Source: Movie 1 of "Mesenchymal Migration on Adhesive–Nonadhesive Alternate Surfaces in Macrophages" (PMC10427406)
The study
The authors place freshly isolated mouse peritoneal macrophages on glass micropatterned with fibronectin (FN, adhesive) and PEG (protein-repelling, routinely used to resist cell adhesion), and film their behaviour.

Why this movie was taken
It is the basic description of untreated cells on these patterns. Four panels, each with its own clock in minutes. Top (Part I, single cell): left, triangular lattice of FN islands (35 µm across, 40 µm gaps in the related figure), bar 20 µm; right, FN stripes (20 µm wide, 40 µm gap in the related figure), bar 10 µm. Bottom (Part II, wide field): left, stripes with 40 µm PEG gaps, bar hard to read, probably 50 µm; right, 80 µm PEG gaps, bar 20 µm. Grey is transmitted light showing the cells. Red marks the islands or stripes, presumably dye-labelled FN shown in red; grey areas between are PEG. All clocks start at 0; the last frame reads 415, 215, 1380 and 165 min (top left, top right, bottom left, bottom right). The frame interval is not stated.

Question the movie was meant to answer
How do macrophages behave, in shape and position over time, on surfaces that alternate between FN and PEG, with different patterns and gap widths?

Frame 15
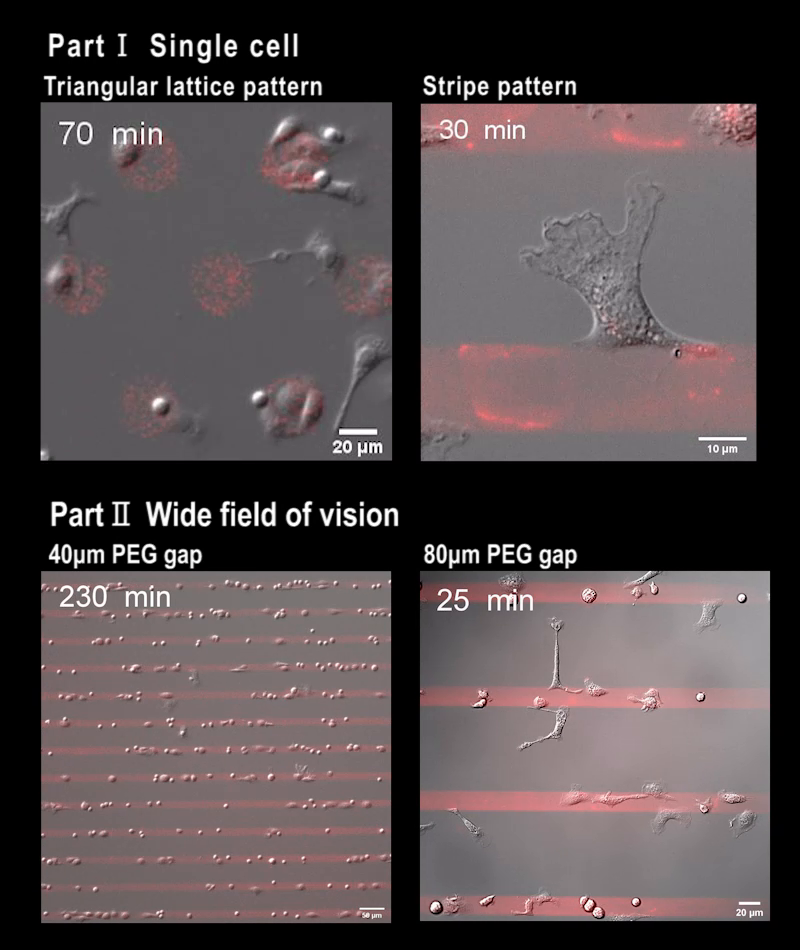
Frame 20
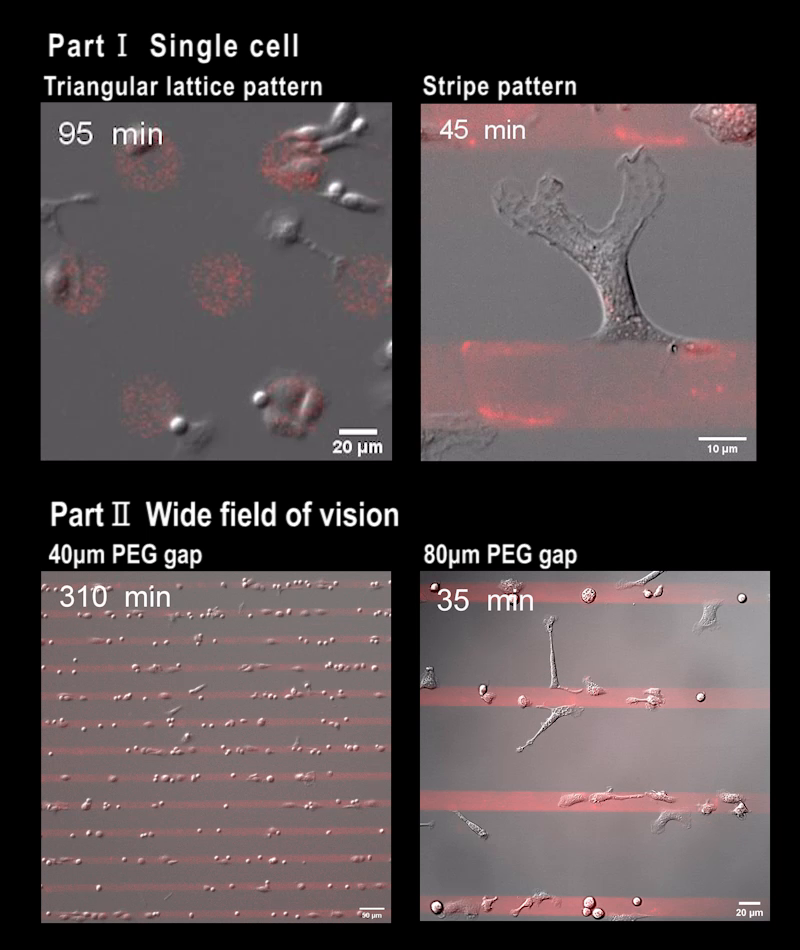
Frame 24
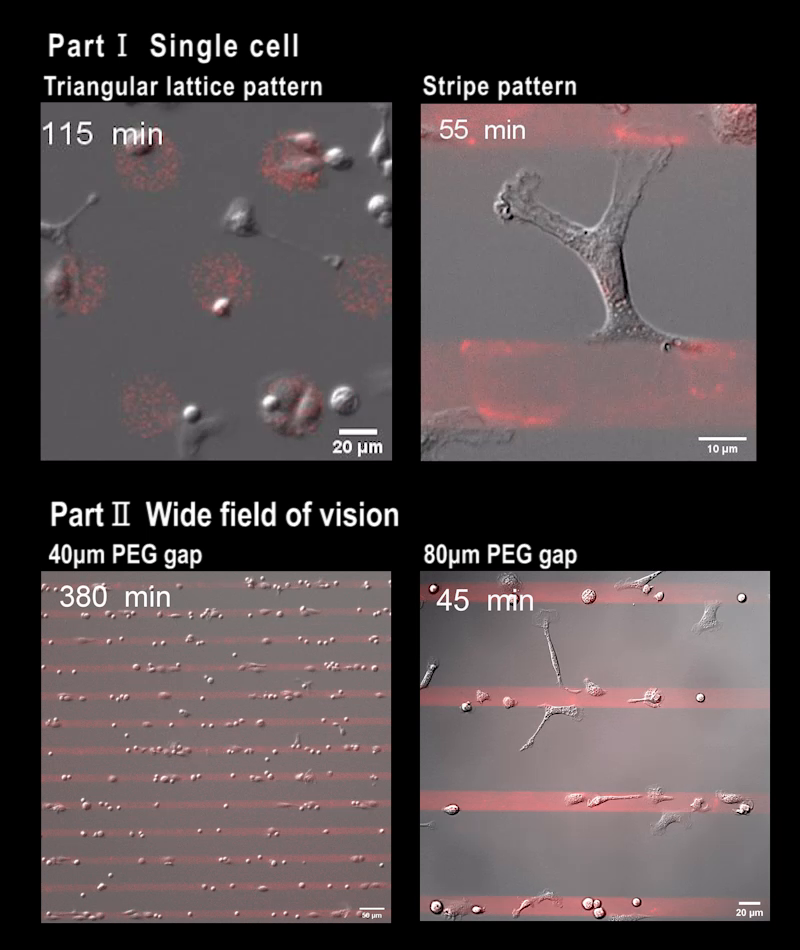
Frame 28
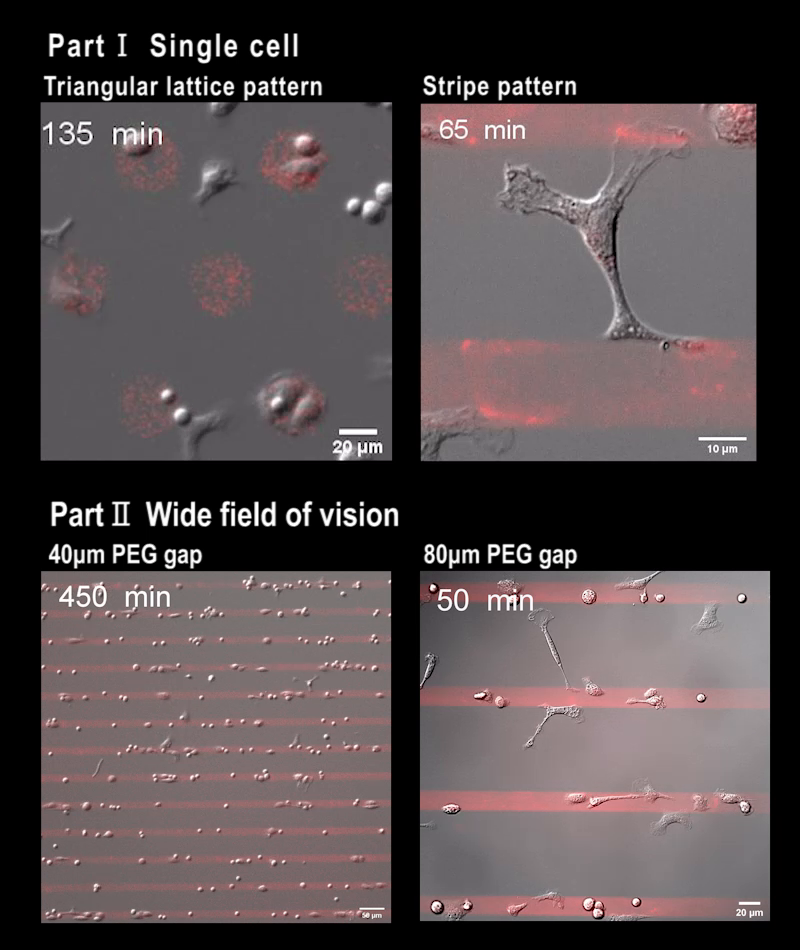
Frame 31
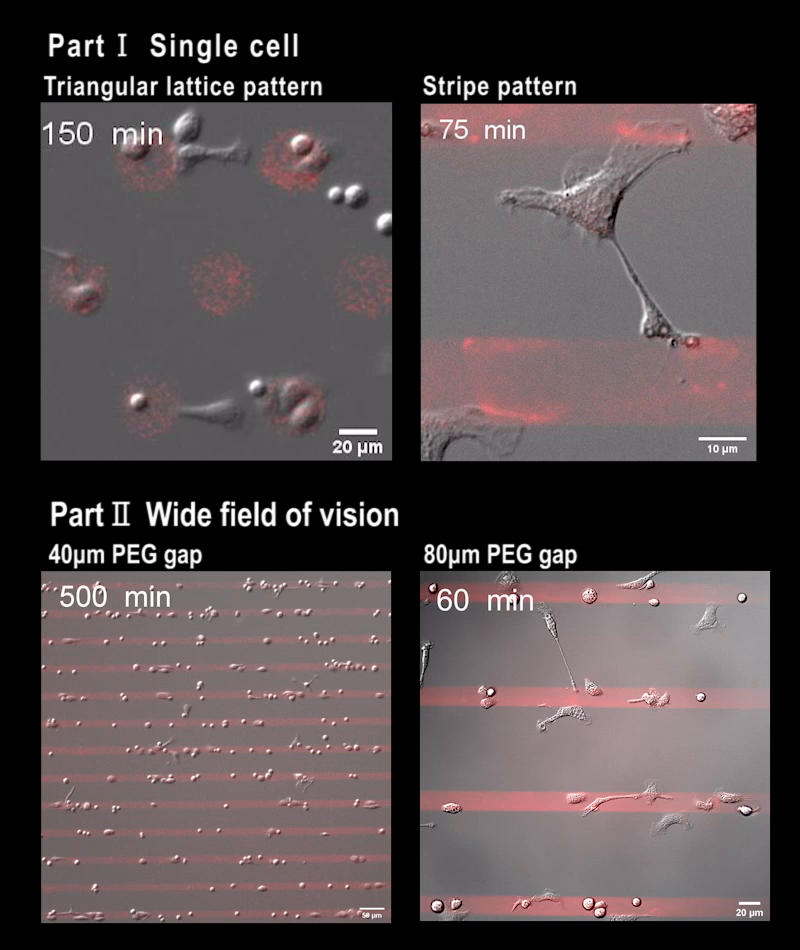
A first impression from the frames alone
Fibronectin label appears inside the part of the macrophage lying over PEG and builds up in vesicles. Seen: the body over PEG shows little or no label at first, scattered labelled points by about 30-35 min, and bright vesicles at 160-215 min, while the thin lamella stays unlabelled. The label travels with the cell. Inference: the cell probably strips and internalises fibronectin from its adhesive ground. Uptake could supply recycled ligand or integrins for use on PEG, but no label trail is visible on crossed PEG. Autofluorescence and soluble dye taken up by macropinocytosis remain alternatives.

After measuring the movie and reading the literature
Some crossing macrophages carry red granules over PEG
One mouse macrophage crossing a non-sticky gap carried fluorescent granules, possibly swallowed pieces of the labelled protein it had stood on, but most comparable cells in the paper's movies show none and nothing indicates that the granules help crossing.

The reader saw fibronectin label appear and build up in a macrophage crossing PEG. The red signal is real in this one cell, but its cause is not established and most comparable cells do not show it.

What speaks against the proposed story comes first. Of eight panels in which a macrophage that had been on fibronectin could be measured over PEG away from the stripe, two show granular red: this cell and a CytoD cell. Six do not, including a thick PGE2 cell, a vacuole-filled retracting cell and Y27632-treated crossing cells. Stripe label under the arriving cell fell 24%, an untouched stretch 21%, so stripping is not shown. No unlabelled-fibronectin, dye-only, inhibitor or lysosome control exists in these files.

What is seen: red over PEG rises from zero to about 20,000 units by 65-95 min and 39,000 at 215 min, in granules of the thick body and not in the lamella, while stripes fade. In-cell signal reaches 0.8-0.9 of stripe label during crossing and 1.5-1.7 late. But red already lay at the rear edge on the stripe at 5-20 min, then moved steadily with the body as the vacated edge dimmed. The appearance is therefore at least partly transport. Granules did not brighten during crossing; the rise came after more than an hour on the second stripe.

For this cell, endocytosed labelled fibronectin is the best reading at about 55%. The dye is covalent and the cell had at least an hour on the stripe, and a macrophage not yet in contact with fibronectin is dark (n=1). Autofluorescence (25%) and soluble dye (12%) remain open, since panels have unknown gains.

A role in crossing is unsupported. Crossed PEG returns to baseline, cells without visible label extend or cross, and the paper shows podosome-bearing extensions onto PEG from glass and HMDS, although serum fibronectin could coat those. The red arc on PEG in the CK666 panel is fixed from its first frame.

Fig. 1B prints the same pinkish cell without comment; Figs 2, 3, S2, S3 and S6 do not address uptake. The nearest paper opened describes labelled matrix taken up into lysosomes by migrating breast cancer cells, with proper controls. What is left as new is one untreated macrophage possibly doing the same across PEG: an ordinary, uncontrolled case.

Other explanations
1. Autofluorescence of lysosomes/lipofuscin/flavin (485/20 excitation, 510 emission shown in red), perhaps rising under illumination: about 25%. For: a minority of bright cells among dark ones, late rise against bleaching. Against: thick PGE2 cell and pre-contact cell dark relative to their stripe; gains unknown, so not excluded.
2. Fluid-phase uptake of free dye or desorbed labelled FN: about 12%. No dye-removal step is described. Against: other cells in similar medium are dark.
3. Label stuck to the surface or dragged from the stripe, not internalised: about 5%. Fits the bright rear line at 5-20 min; poor fit to later round vesicles.
4. Overlay, compression or focus artefact as sole cause: about 3%; focus may distort the time course.
5. Function: recycled FN or integrin used on PEG (not exclusive of the above): under 5%. Crossed PEG returns to 1.0-1.3; cells that cross or extend show no label; Fig. S3E,F shows macrophages extending onto PEG from HMDS and glass without patterned FN (serum FN not excluded); detached cells round up in 11.9 min.

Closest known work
PMC11637276 (PLoS Biol 2024; OPENED, passages): invasive breast cancer cells take up NHS-dye-labelled collagen I, Matrigel and cell-derived matrix by macropinocytosis with β1 integrin, pass it to EEA1 and then LAMP2 compartments, and do so while migrating on 2D collagen; it also cites uptake of fibronectin-bound α5β1 as required for invasive migration of A2780-Rab25 cells. SAME: succinimidyl-ester-labelled coated matrix seen in vesicles of migrating cells. DIFFERS: cancer cells, mainly collagen/Matrigel, with dye and inhibitor controls; no macrophage, no PEG gap.
Abstract openings only, not opened: PMC5122980 (endocytosis of FN with α5β1 in endothelium), PMC4783353 (FN endocytosed and degraded in lysosomes), PMC3202633 (FN-triggered α5β1 endocytosis), PMC3265176 (macrophage lipofuscin-like autofluorescence).
Left as new: only that a primary macrophage may carry such label over PEG, one untreated cell.

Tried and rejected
Label trail on crossed PEG: none, back to baseline. Stripping of stripe under the cell: no loss beyond fading. Repeat in other cells: 1 of 7 panels. An earlier mask gave M3 Retracted 15 and M3 Detached 13; moving the mask away from the stripe removed this, so it was stripe-edge spill. Red arc on PEG in M6 CK666: there and unchanged from frame 1, so not a seen deposit. First total lost the body near the upper stripe, redone with registration. Lattice mask mixed islands and cells, discarded; by eye the lattice crossing cell is grey. Absolute intensities across movies cannot be compared.

